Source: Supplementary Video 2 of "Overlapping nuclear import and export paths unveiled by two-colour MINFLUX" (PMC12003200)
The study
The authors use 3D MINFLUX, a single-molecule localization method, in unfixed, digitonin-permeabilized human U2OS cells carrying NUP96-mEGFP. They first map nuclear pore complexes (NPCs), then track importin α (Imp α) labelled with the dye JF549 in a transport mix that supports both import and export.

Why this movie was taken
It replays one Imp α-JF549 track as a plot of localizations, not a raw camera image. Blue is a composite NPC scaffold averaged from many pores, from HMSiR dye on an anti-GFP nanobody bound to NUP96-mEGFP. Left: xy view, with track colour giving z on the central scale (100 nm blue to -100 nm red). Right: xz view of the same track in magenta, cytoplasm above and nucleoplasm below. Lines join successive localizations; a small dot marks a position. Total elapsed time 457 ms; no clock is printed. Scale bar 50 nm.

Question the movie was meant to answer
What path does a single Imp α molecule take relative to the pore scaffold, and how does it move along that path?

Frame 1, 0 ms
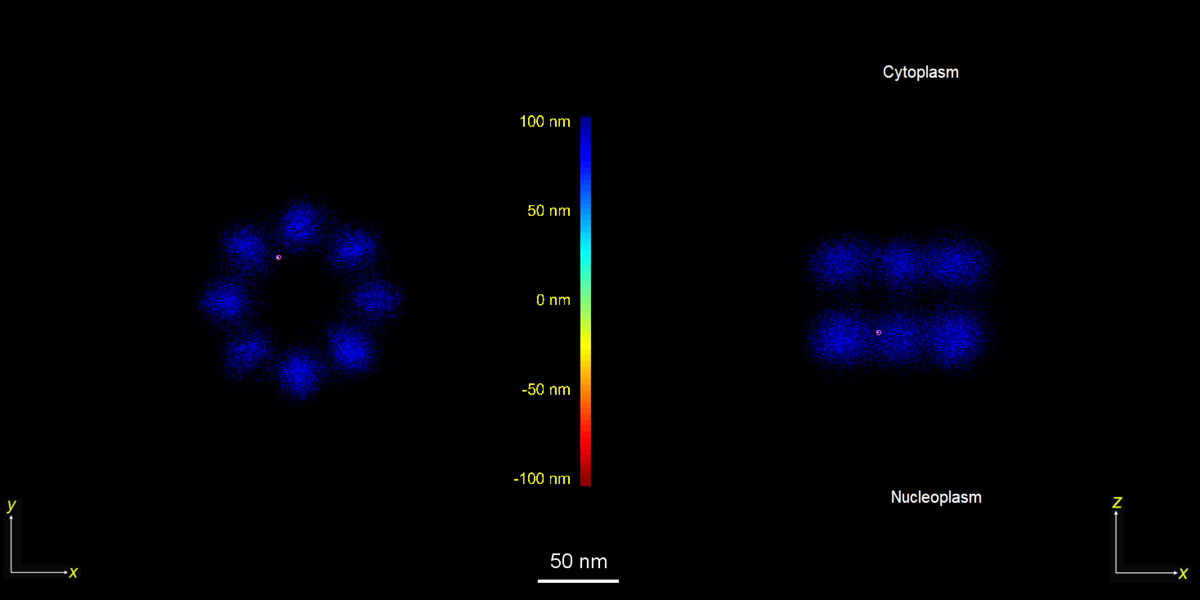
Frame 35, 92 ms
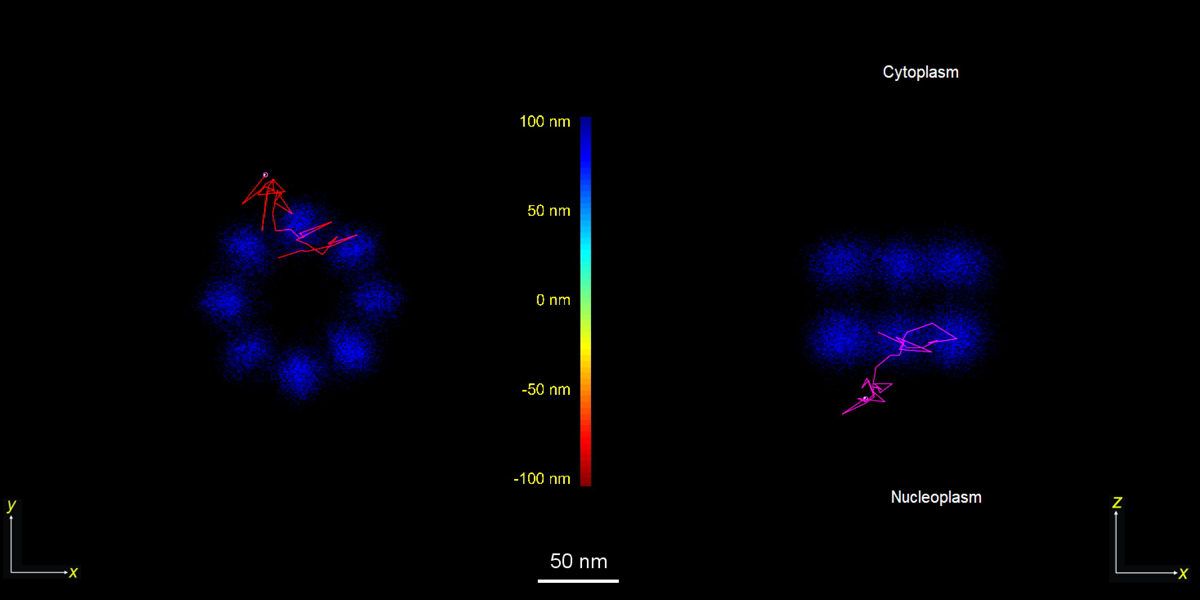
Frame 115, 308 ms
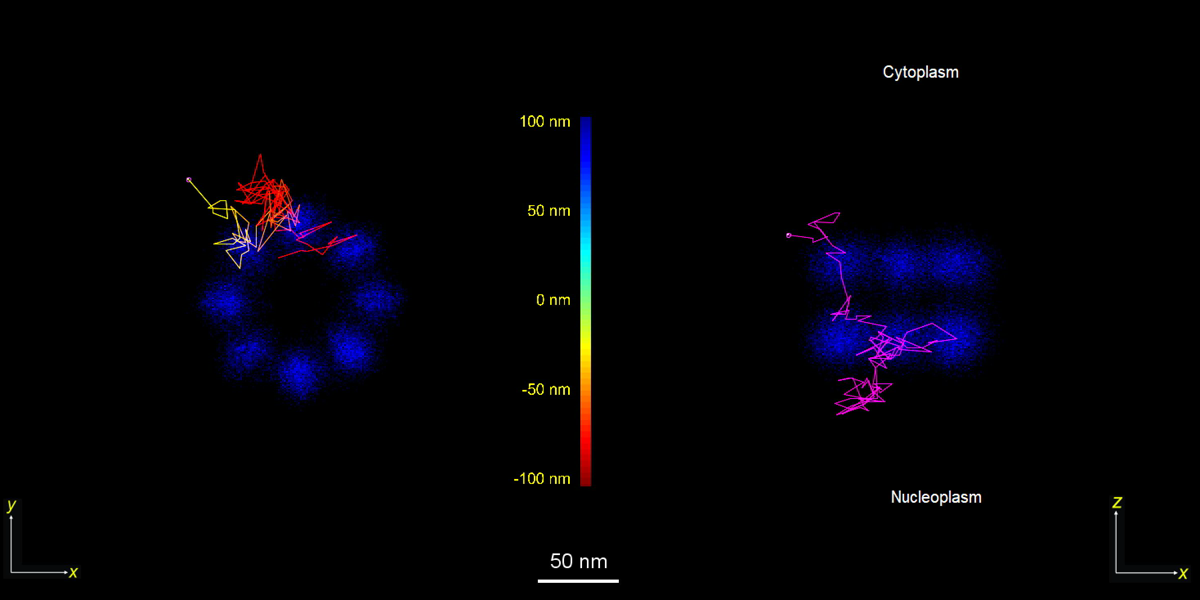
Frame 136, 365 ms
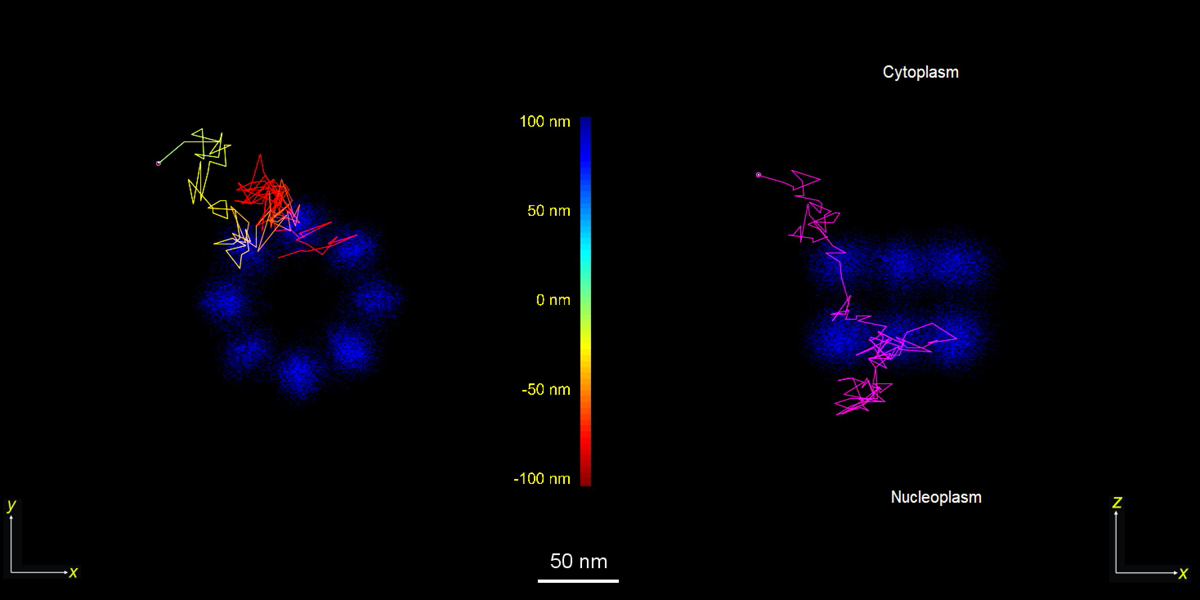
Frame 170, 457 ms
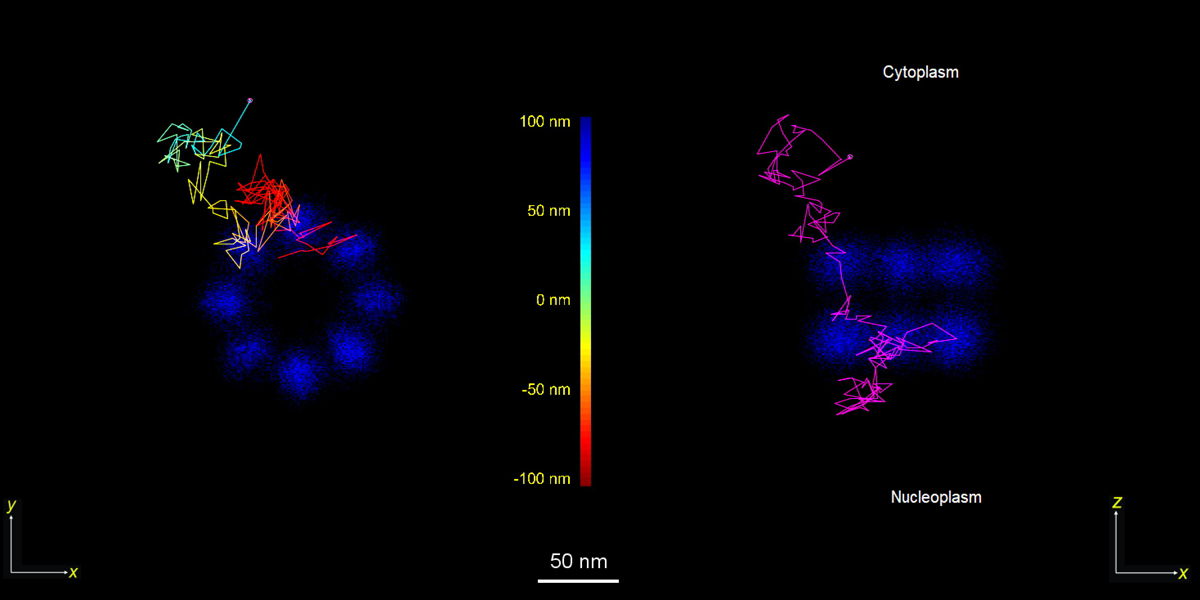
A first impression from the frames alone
A long nuclear search precedes a crossing of only a few steps. Seen in frames: dense tangles on the nuclear side and around the nucleoplasmic ring contrast with a nearly bare thread between the midplane and the cytoplasmic ring. The notes put the dwell at roughly 190 ms and the crossing at about 8 ms, with ordinary step lengths. Inference: loading with CAS-RanGTP, or productive entry, may limit export rather than travel through the channel. The crossing could still be three chance-aligned steps of a random walk.

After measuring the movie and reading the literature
Fast pore crossing after a long nuclear wait
In one track, an importin molecule lingers on the nuclear side of a pore and then covers the stretch from the pore's middle to its cytoplasmic ring in three steps, but it lingers just as long afterwards and needs about 19 steps for the whole barrier, so the track does not show that the nuclear wait is what limits export.

Importin α must leave the nucleus bound to CAS and RanGTP, so a long nuclear wait and a quick crossing could mean that loading limits export. The tests that would decide this, time-stamped export tracks and omission of CAS or RanGTP, could not be run. What follows rests on one export track.

I recovered all 200 positions; all 199 segments match the drawn track. The contrast is real: 98 localizations lie below the midplane, then three steps reach the cytoplasmic ring. But that thread is half the barrier. By the authors' definition, -25 to +25 nm, the crossing takes 19 steps, about 44 ms at the mean interval, against their export median of 8.7 ms. Nor is the wait one-sided: 102 localizations lie on the cytoplasmic side. The track begins inside the barrier, so the nuclear dwell is truncated. The quoted 190 ms becomes about 163 ms if 457 ms spans the file, and real intervals are uneven.

Is the short passage special? Unbiased walks that happen to cross need a median of 21-28 steps for the barrier. With pauses, of the kind the authors infer, 22-34% show a half-crossing this short; without pauses, 4-11%. Several results went against simple wandering. The sparse midplane is rare without pauses (3-4%, after allowing for the choice of window) and uncommon with them (10-16%). The final position is reached by only 1-4% of crossers, and dwell plus short passage together by 1.5-13%. I therefore favour wandering with pauses, at about 60%, and give a thin barrier or biased step near the midplane about 25%.

Neither explanation is specific to export. The import movie lingers on the cytoplasmic side and then makes a five-step passage; both abortive movies linger without crossing. By eye, published export tracks cluster on either side, and the pooled map is bright at both rings with a modest dip between. A nuclear loading bottleneck is thus not shown, and its mechanism is untested.

The paper plots this track, describes small localized steps mixed with larger displacements, and suggests that pauses may be assembly or disassembly sites, with too few tracks to establish them. The nearest paper, a 2026 commentary, already reads these movies as exploration plus bursts of 2-4 steps and infers bias. Messenger RNA export was earlier described as slow at both faces and fast in the centre. What is left is modest: in these two crossing movies the burst alone does not establish bias, although a uniform walk without pauses fits poorly.

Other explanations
1. A thin barrier or a biased fast step near the midplane, acting in both directions. About 25%. For: 2 of 2 crossing movies have short final passages; sparse midplane counts; abortive tracks virtually never cross z=0; a commentary reads these movies so. Against: pauses alone give similar passages in 22-34% (export) and 47-55% (import) of crossers; the midplane is dimmer but not empty in the pooled map.

2. CAS-RanGTP loading or productive entry limits export. About 10%. For: the mix contains GST-CAS, RanGDP and GTP and the authors allow complex assembly as a cause of pauses. Against: 102 localizations follow the crossing against 98 before; the import track shows the same pattern on the other side; by eye, 4 of 21 tracks in Extended Data Fig. 8 (g, k, n, t) cluster at or beyond the cytoplasmic ring, while a, b, d and m cluster on the nuclear side. Untested by any perturbation.

3. Display or sampling artefact. About 5%. The even playback hides uneven intervals, and localizations lost to quality filtering (Extended Data Fig. 6) could thin a fast segment; not testable without time stamps. Wrong readout is unlikely (199 of 199 segments).

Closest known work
Nearest: PMC13343124 (opened; Trends Cell Biol 2026). It inspects this paper's trajectories and movies and says productive crossings are short directional bursts of 2-4 localization steps, the longer residence reflecting exploration and binding. Same observation on the same data; it infers bias. What is left as new is small: step counts for two movies, and the check that an unbiased walk with pauses is not excluded, while one without pauses fits poorly.

PMC4159864 (opened in passages): mRNA export as docking about 80 ms, transport 5-20 ms, release about 80 ms; later 5.5, 1.6 and 4.9 ms. Same kind of pattern, different cargo.

PMC8551241 (opened in passages): pre-60S export, 24 ms, one rate-limiting step placed near the cytoplasmic ring; failed attempts peak at the basket. Same question, different cargo and location.

PMC12003200 (source, opened).

From memory only: single-molecule work on importin-alpha/CAS assembly at pores (about 2013); two searches did not return it.

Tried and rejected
- Readout error: rejected, 199 of 199 segments match.
- Larger axial diffusion in the channel: not found.
- One-sided dwell: rejected, 98 versus 102.
- Midplane choice: a 3-nm shift leaves 18-19 steps.
- Whole-track shuffle: 81%, but weak because it is not tied to the channel.
- Uniform unbiased walk without pauses: strained by the midplane gap (3-4% for export) and the end position (1-4%).
- My earlier statement that simulations covered both tracks was made before import was simulated; it has now been run.
- Limits: one-dimensional walk, assumed noise and pause length, no time stamps, two crossing tracks.

